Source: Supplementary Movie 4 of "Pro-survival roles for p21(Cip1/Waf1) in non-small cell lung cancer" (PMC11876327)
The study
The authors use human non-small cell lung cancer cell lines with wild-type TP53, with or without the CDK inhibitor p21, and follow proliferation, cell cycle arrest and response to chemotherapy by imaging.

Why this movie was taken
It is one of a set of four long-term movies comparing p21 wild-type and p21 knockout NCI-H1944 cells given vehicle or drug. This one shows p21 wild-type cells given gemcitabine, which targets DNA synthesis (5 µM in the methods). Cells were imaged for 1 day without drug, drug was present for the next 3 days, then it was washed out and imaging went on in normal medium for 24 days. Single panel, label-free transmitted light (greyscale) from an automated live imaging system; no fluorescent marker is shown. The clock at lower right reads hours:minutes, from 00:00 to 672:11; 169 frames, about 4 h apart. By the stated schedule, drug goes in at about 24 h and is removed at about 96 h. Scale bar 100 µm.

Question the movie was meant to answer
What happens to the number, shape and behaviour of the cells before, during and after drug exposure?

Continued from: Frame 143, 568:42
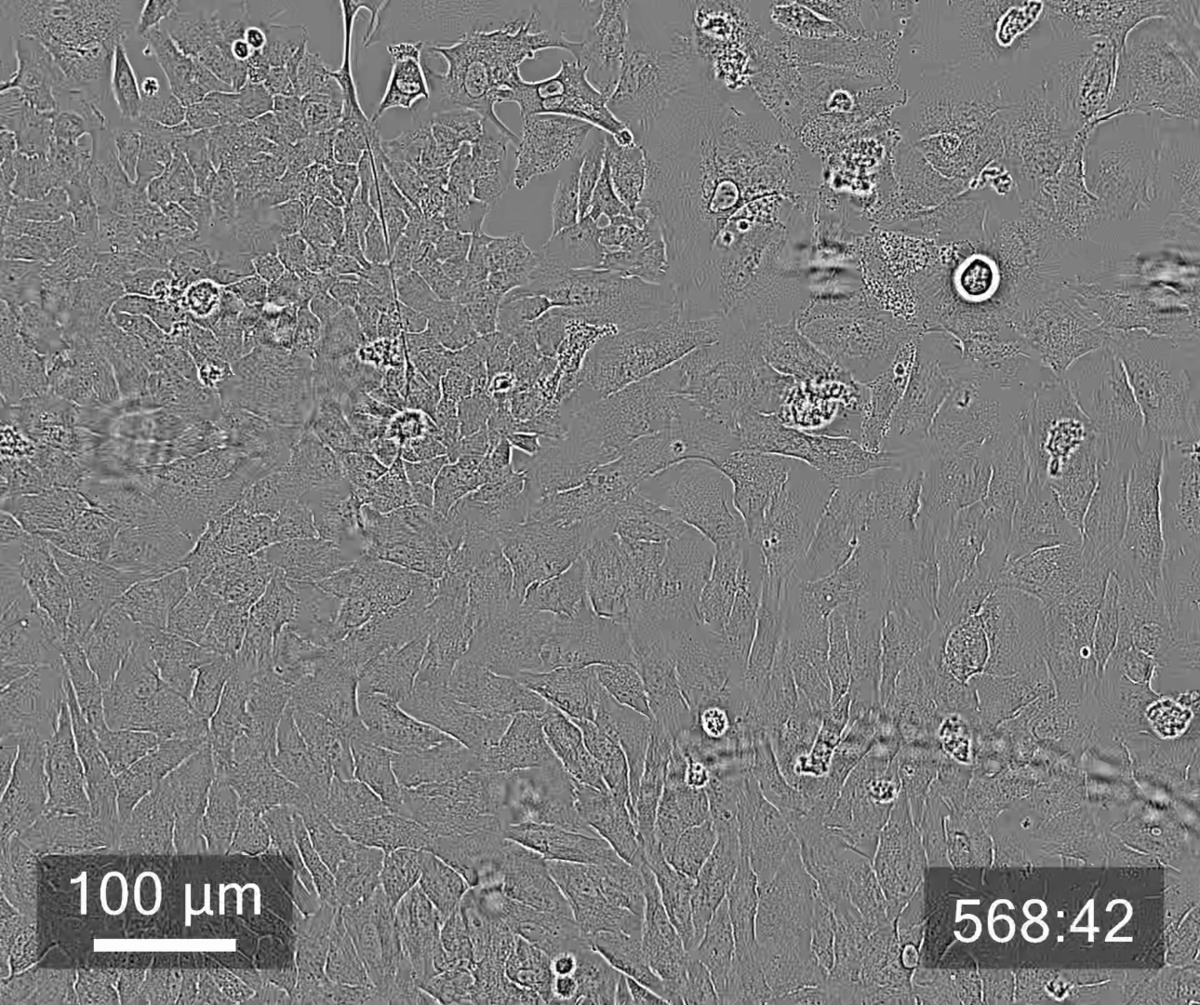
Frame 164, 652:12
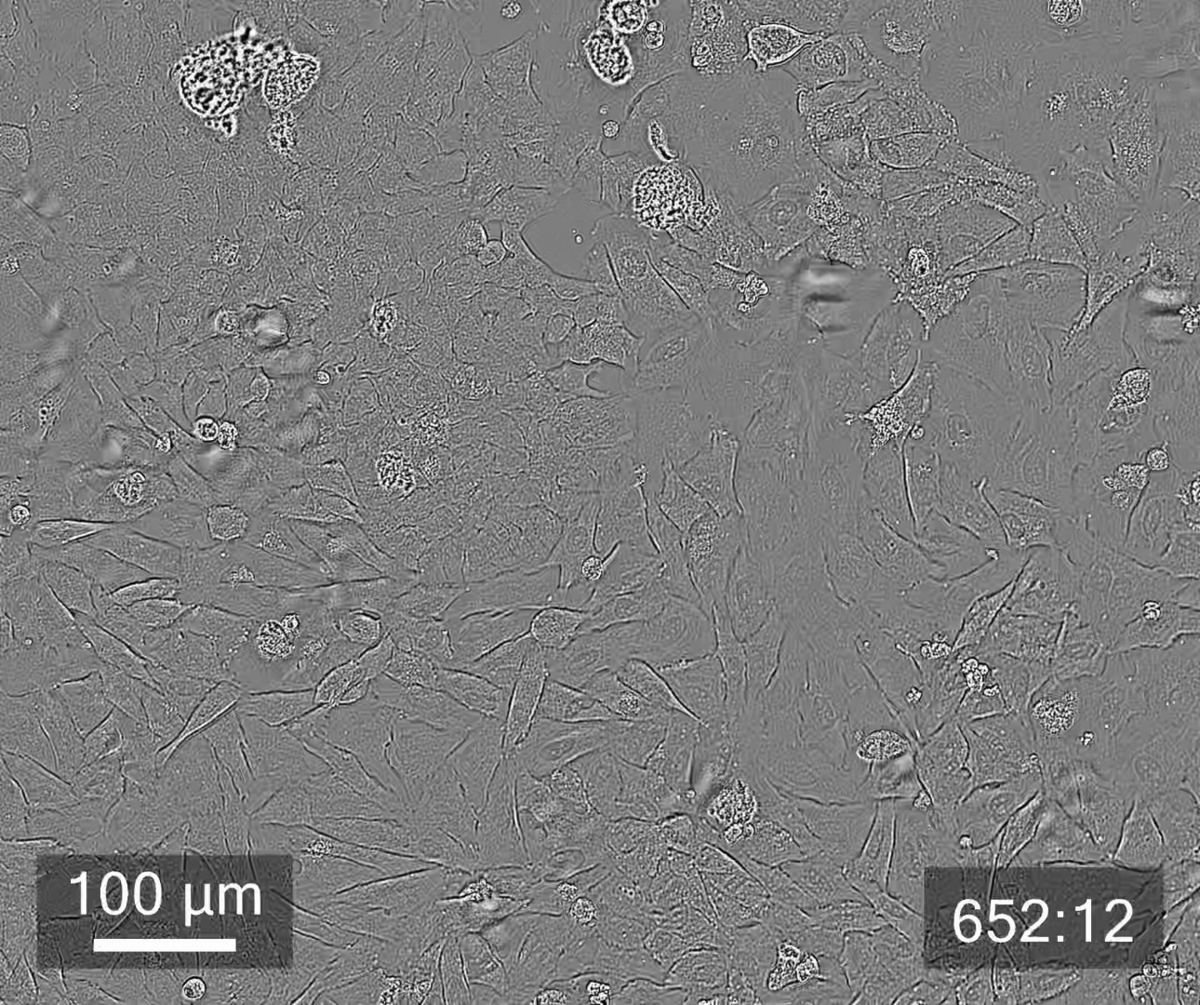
Recovery continues, with dividing cells keeping the layer closed while damaged cells still die among them, about 23 days after washout. New pairs of small, smooth round cells appear in or beside the cobblestone sheet at 584, 624 and 640 h and do not persist as fixed pairs, as expected for daughters that flatten, though no division can be followed through. Below the sheet, slender cells remain crowded but cross one another at more varied angles.

One giant cell shows the opposite fate. Beside the sheet it stands rounded, at first with a wide balloon of membrane at 588 and 592 h, and remains about 50 µm wide and unspread to 620 h. At 624 h it is a rough mass ringed by blebs; by 628 h most blebs are gone but the coarse, granular body remains. Over 30 h of rounding without daughters suggests late death of an enlarged, possibly polyploid survivor, perhaps after a failed mitosis. Another unspread round cell, probably the one noted earlier, drifts along the top through 640 h, making normal mitosis very unlikely.

The upper right now carries more cover, though its cells stay broad and granular. The sheet and its margin keep their places between 648 and 652 h, while several loose rounded masses disappear or turn up elsewhere, so a medium exchange probably moved only what was barely attached.

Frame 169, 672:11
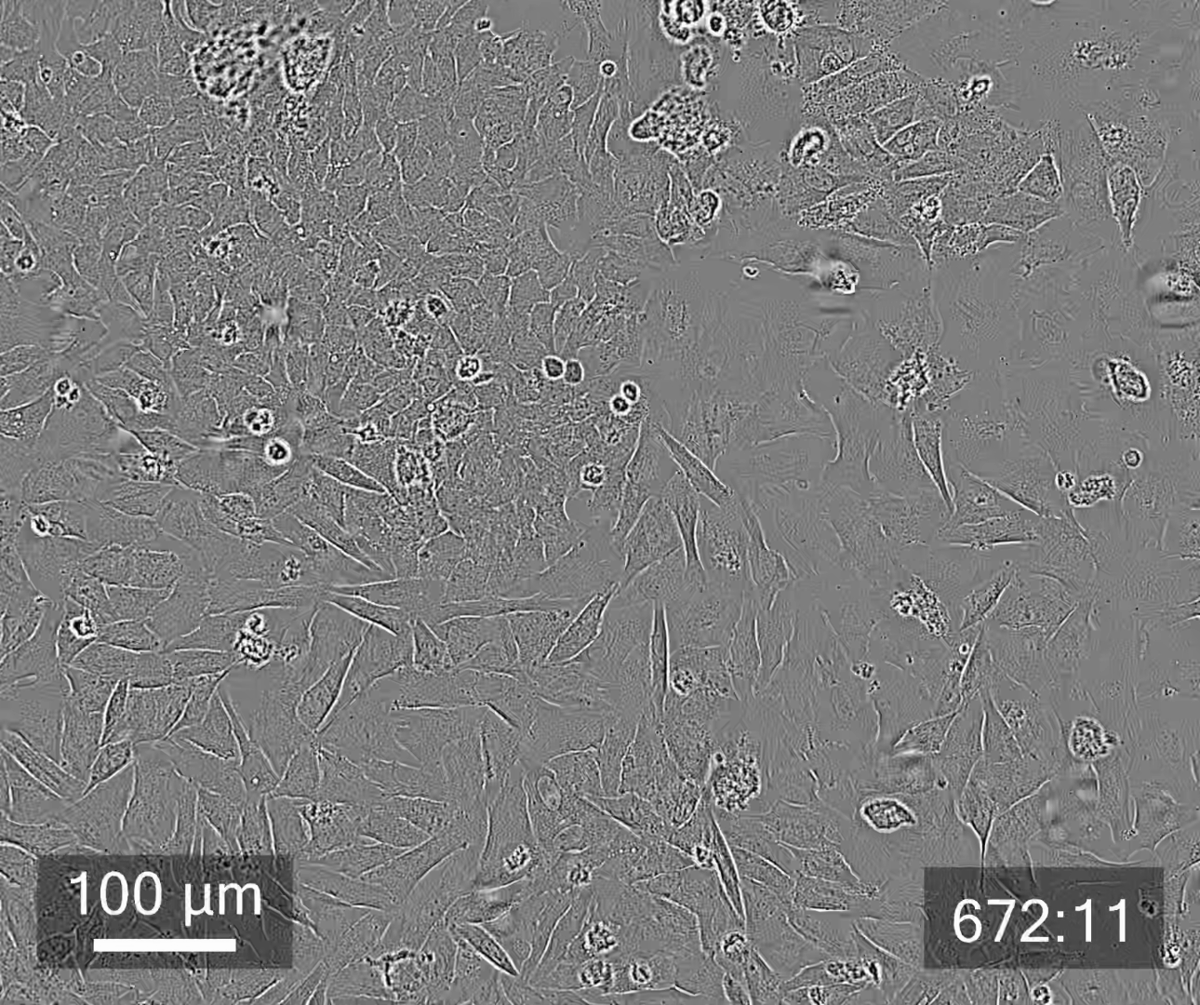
The population ends the movie in partial regrowth: about 24 days after washout, a proliferating colony coexists with cells that still look arrested or dying. Within the cobblestone sheet, paired cells are seen at 656 and 664 h and are gone 4 h later, as expected for daughters flattening back into the layer. Two new smooth pairs stand at its right margin at 672 h, so division is probably frequent, though no complete mitosis is captured. The sheet and neighbouring flat cells also narrow the smooth gap at that margin.

One pair at the sheet's lower left stays rounded from 656 to 672 h, so my earlier use of paired round cells as a division sign was too general; this one is more likely stalled or dying. Broad, granular cells persist at upper right, and rough masses remain. Gemcitabine thus left unequal fates: death, lasting enlargement and, in some survivors or their descendants, renewed cycling. Temporary p21-supported arrest could have allowed that escape, but only comparison with the knockout can test it.

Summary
NCI-H1944 cells must copy DNA to multiply, the step gemcitabine attacks. Damage can activate p53 and p21, which blocks the CDKs, though no frame shows these molecules directly. Before drug, cells divided and spread, largely covering the dish by 24 h. They kept spreading for about 20 h in drug. Many then rounded up from 44–68 h and were probably dying, and the attached layer thinned from over 90% cover at 60 h to a little over half at 96 h, while survivors became broad and flat but stayed motile and gathered round cells into clumps. The scheduled washout removed most clumps by 100 h without visibly reducing the attached cover, but loss continued, leaving the centre largely bare by 168 h. A second abrupt loss of aggregates, between 264 and 268 h in the same field, probably followed another medium exchange and left sparse survivors at 316 h. Flat cells moved in from about 384 h, and a patch of about six small cells at 400 h grew into a cobblestone sheet by 528 h. At 672 h this colony coexists with broad, granular cells and rough, probably dying ones.

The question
The movie answers this well for one field. Number rises before drug (00:00–24 h), falls through delayed loss during and after it (about 64–168 h), stays low at 316 h, and recovers from about 400 h to 672 h. Shape shifts from modest epithelial-like cells to broad or spindle-shaped survivors (124 h), then to a mix of small cobblestone, slender and giant cells. Movement persists throughout, whereas convincing division returns only at about 420 h, nearly two weeks after washout. Death, arrest and renewed cycling are inferred, because no complete mitosis is captured after drug and immigration contributes. In the companion movies, vehicle-treated p21 wild-type cells also carry many rounded cells but keep a closed layer, whereas gemcitabine-treated knockout cells lose far more cover by 100 h, are nearly absent from 268 h and do not regrow by 672 h. That fits p21 aiding survival, although each is a single field.

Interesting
1. Regrowth is uneven: a compact small-cell colony roughly doubles each day from 400 to 456 h beside giant, apparently non-dividing cells. Paired and bridged daughters make division likely; whether one survivor founded the colony is unsure. Lineage barcodes with live p21 and CDK2 reporters would test whether founders had lower p21 or less initial damage.

2. Survivors haul rounded cells, merging aggregates (176–216 h) and pulling pieces away (216–232 h). Movement is clear, but active traction is only probable, and I cannot tell whether survivors engulf what they gather. Some vacuole-filled cells stay attached for days. Myosin inhibition, traction measurements and pH-sensitive labelling of dead cells would separate pulling, drift and engulfment.

3. Giant cells round up for many hours without dividing. One about 40 µm across at 460–476 h probably respreads as a vesicle-packed cell that is gone by 492 h; another stays rounded from 588 to 620 h and blebs at 624 h. Failed mitosis of polyploid cells could explain both; this is tentative. Chromatin and caspase reporters would show whether failed mitosis preceded death.

